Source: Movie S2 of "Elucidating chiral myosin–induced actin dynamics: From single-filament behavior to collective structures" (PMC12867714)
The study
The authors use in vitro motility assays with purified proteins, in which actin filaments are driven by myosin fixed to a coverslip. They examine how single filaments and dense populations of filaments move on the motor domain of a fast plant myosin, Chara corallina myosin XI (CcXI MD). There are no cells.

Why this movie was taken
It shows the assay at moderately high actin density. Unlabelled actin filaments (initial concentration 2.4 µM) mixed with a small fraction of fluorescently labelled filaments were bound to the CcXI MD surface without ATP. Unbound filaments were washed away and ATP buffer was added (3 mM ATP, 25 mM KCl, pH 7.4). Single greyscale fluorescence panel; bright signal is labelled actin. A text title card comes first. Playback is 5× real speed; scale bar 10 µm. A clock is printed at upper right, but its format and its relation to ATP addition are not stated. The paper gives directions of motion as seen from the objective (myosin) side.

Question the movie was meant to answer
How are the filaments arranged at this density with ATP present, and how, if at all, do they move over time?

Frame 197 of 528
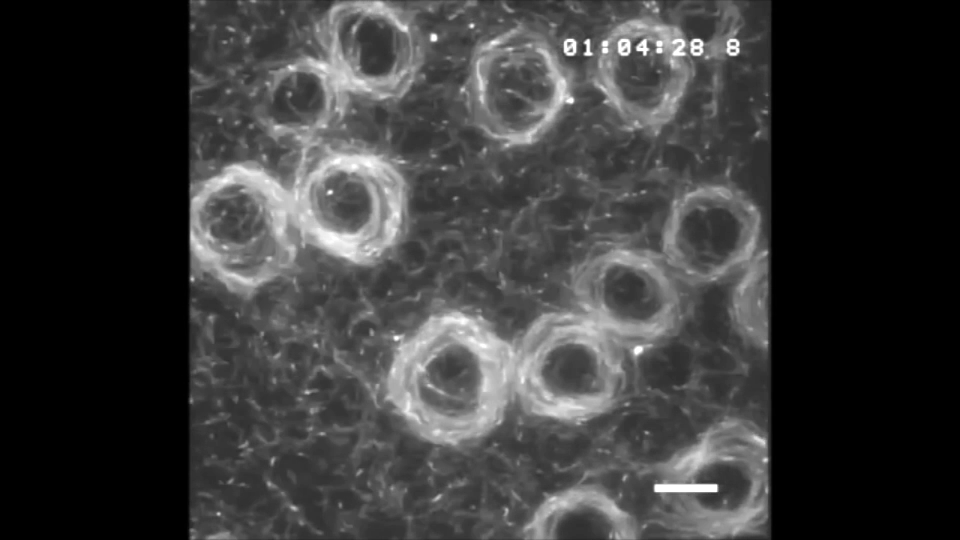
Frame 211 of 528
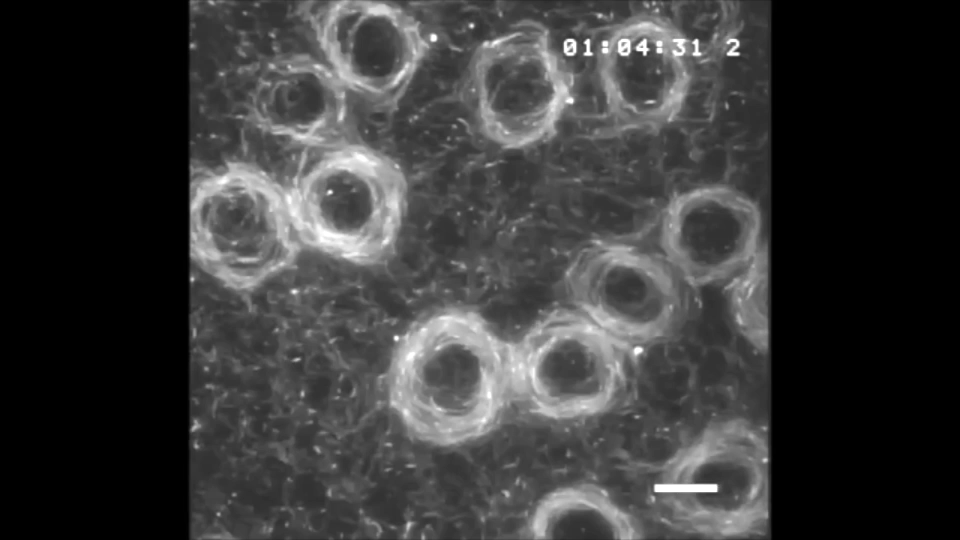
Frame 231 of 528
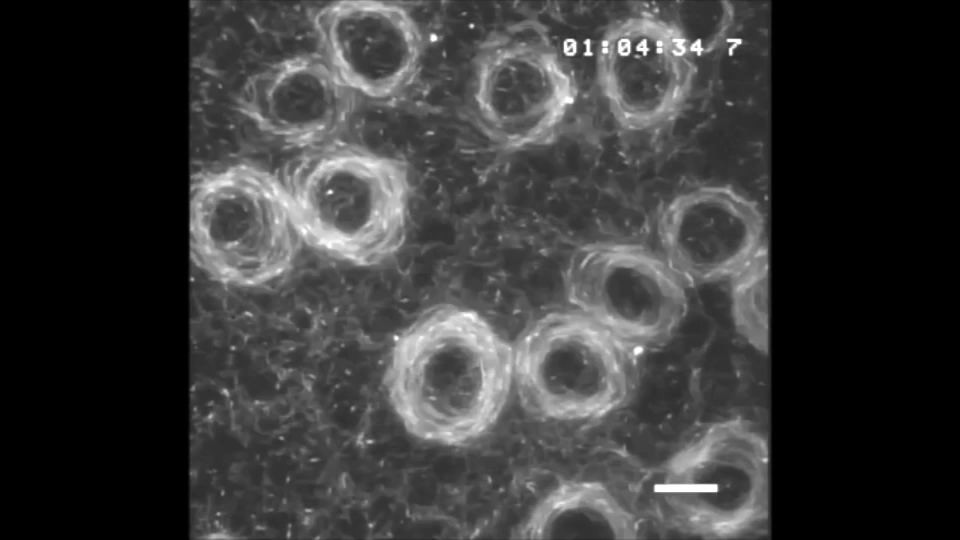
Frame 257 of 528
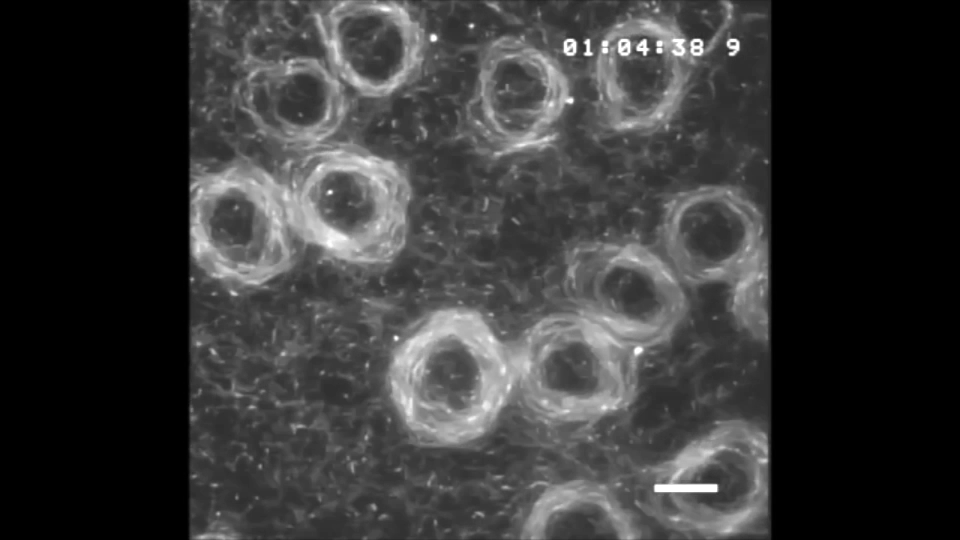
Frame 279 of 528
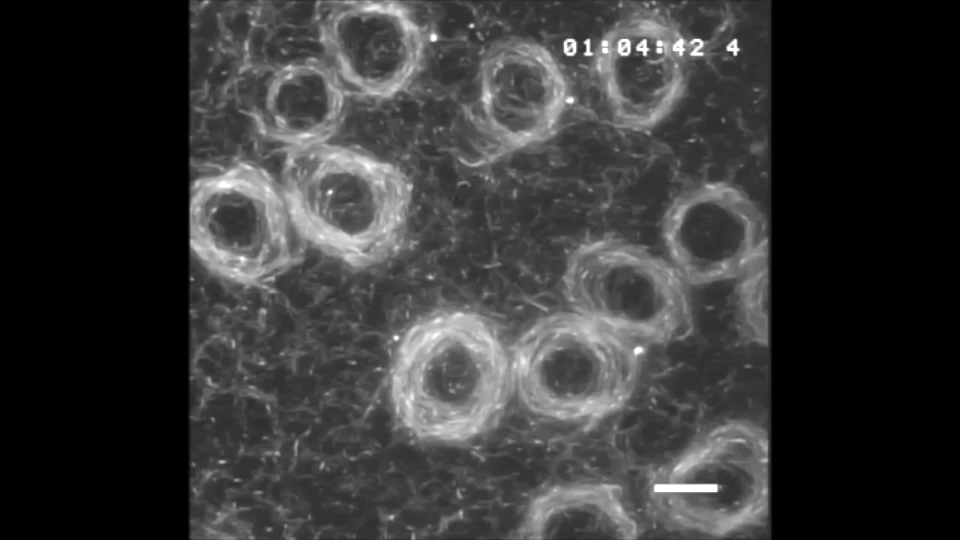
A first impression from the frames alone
Counterclockwise filaments travel for most of a lap inside clockwise rings at undiminished speed. Seen: one bright tracer runs counterclockwise in the right-hand ring for about 9 s at about 3.3 µm/s, and others appear in at least two more rings. Established: myosin fixes gliding direction by filament polarity, so these filaments lie with opposite polarity along the band. Inference: the dense band guides filaments along its axis (nematic alignment), while the majority direction comes from something weaker, such as the turning bias. A minority filament also has to curve against that bias for most of a lap, so neighbours can apparently override intrinsic curvature.

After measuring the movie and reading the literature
Wrong-way filaments circulate inside clockwise actin rings
In rings of actin filaments that turn clockwise on a plant myosin, a few filaments run the opposite way for most of a lap or more, as the authors themselves report, and one of them may make a U-turn and join the majority.

The rings in this movie turn clockwise, yet some filaments in them travel the other way. With duplicate frames removed and each ring unrolled into angle against time, six long counterclockwise runs stand out in three of the six rings examined. Three exceed 300°: two in the right-hand ring, each in 11 s, and one in the brightest ring, clear for about 1.75 laps. All six move at 3.05-3.8 µm/s. Motion per unique frame is about 1 µm, so they are not aliased clockwise filaments, and those tracked were not quickly expelled.

One part of the title must be narrowed. An unselected count of 4 s tracks found counterclockwise ones slower, 2.4 against 3.2 µm/s (93 and 338 tracks). Many sit at the lower search limit and may be false, and Movie S11, with better sampling, shows equal speeds of 1.8 µm/s. Undiminished speed is therefore shown for the six runs, not for the minority as a whole. The phenomenon is strong in S11 (three of three rings) and sparse in S3, at higher salt.

The biology is largely the authors' own. Fig. 3 counts 89% clockwise and 11% counterclockwise filaments, traces counterclockwise arcs, and reports what happens to wrong-way arrivals; the text describes stable lanes. Fig. 2B is a still of this movie. Their simulations already show two-way alignment without curvature and one-way rings with it. A counterclockwise lap needs a bend of about -8 to -9 deg/µm, while single filaments in Fig. 1C bend at +18±6.3. That fits guidance against the intrinsic bias. Whether neighbours, stiffness or the surface supply it is untested, and polarity was not marked.

What may be new is one event. In the right ring a filament enters from outside at frames 240-246, makes a counterclockwise lap, stalls at nearly the same place at frames 311-317, shows two parallel arms, and a similarly bright track leaves clockwise. Only 0.7% of 400 random starting points in that ring have so strong a clockwise track, although the site was chosen after the fact. Brightness through the turn is noisy, two filaments meeting remain possible, and three sites in S11 gave no second example. If real, it would be polarity correction inside a finished ring, a departure from fixed lanes.

Verdict: a real observation, already reported in its main point; low interest apart from the possible U-turn.

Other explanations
1. Aliasing of clockwise tracers: excluded for the six runs by unique-frame kymographs and by the faster-sampled S11. Under 2%.
2. Rapid expulsion: excluded for the filaments tracked for 8-23 s. Other filaments do leave; one at the edge of the left-inner ring hooks out at frames 472-480. Residence was not measured for an unselected sample.
3. CCW detections borrowed from ring edges or touching rings (two clockwise rings run antiparallel at contact): probably inflates the automated counts, especially outer bins in S11, but does not explain laps inside the band. About 10-15% as main cause.
4. CCW filaments gliding in a separate layer over the band: not testable in single-focus images. About 10%.

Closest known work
PMC12867714 (source, opened) is the nearest: same minority, lanes and fraction. What remains is residence beyond a lap, an unresolved speed comparison, and one possible in-band reversal.
PMC9095588 (passages opened): actin gliding on vesicles, with concentric opposite vortices and polarity sorting as streams merge; not single wrong-way filaments in a chiral ring.
PMC7749307 (passages opened): theory of nematic and polar patterns coexisting and interconverting; no rings.
PMC8017684 (tried, not open): polarity sorting of driven actin on membranes.
Fascin rings, dynein microtubule vortices and kinesin rings are known here only through the source Discussion.

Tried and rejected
Equal speed as a general claim for S2: not kept, because 93 unselected CCW tracks were slower than 338 CW. Automated CCW fraction as a filament count: rejected as inflated. Random-seed path control: right-ring CCW seeds gave mean intensity 15-24 against 25.8 for track B, a weak separation, since some seeds may merge onto it; bright-ring seeds in a different window gave about 16 against 22.6. Apparent V near 45° in the bright ring at frame 290: crossing tracks, as the CCW one continues. U-turns at three S11 sites: none convincing. Integrated brightness through the turn is noisy (2,500-7,400 over frames 296-344), so it supports identity only weakly.

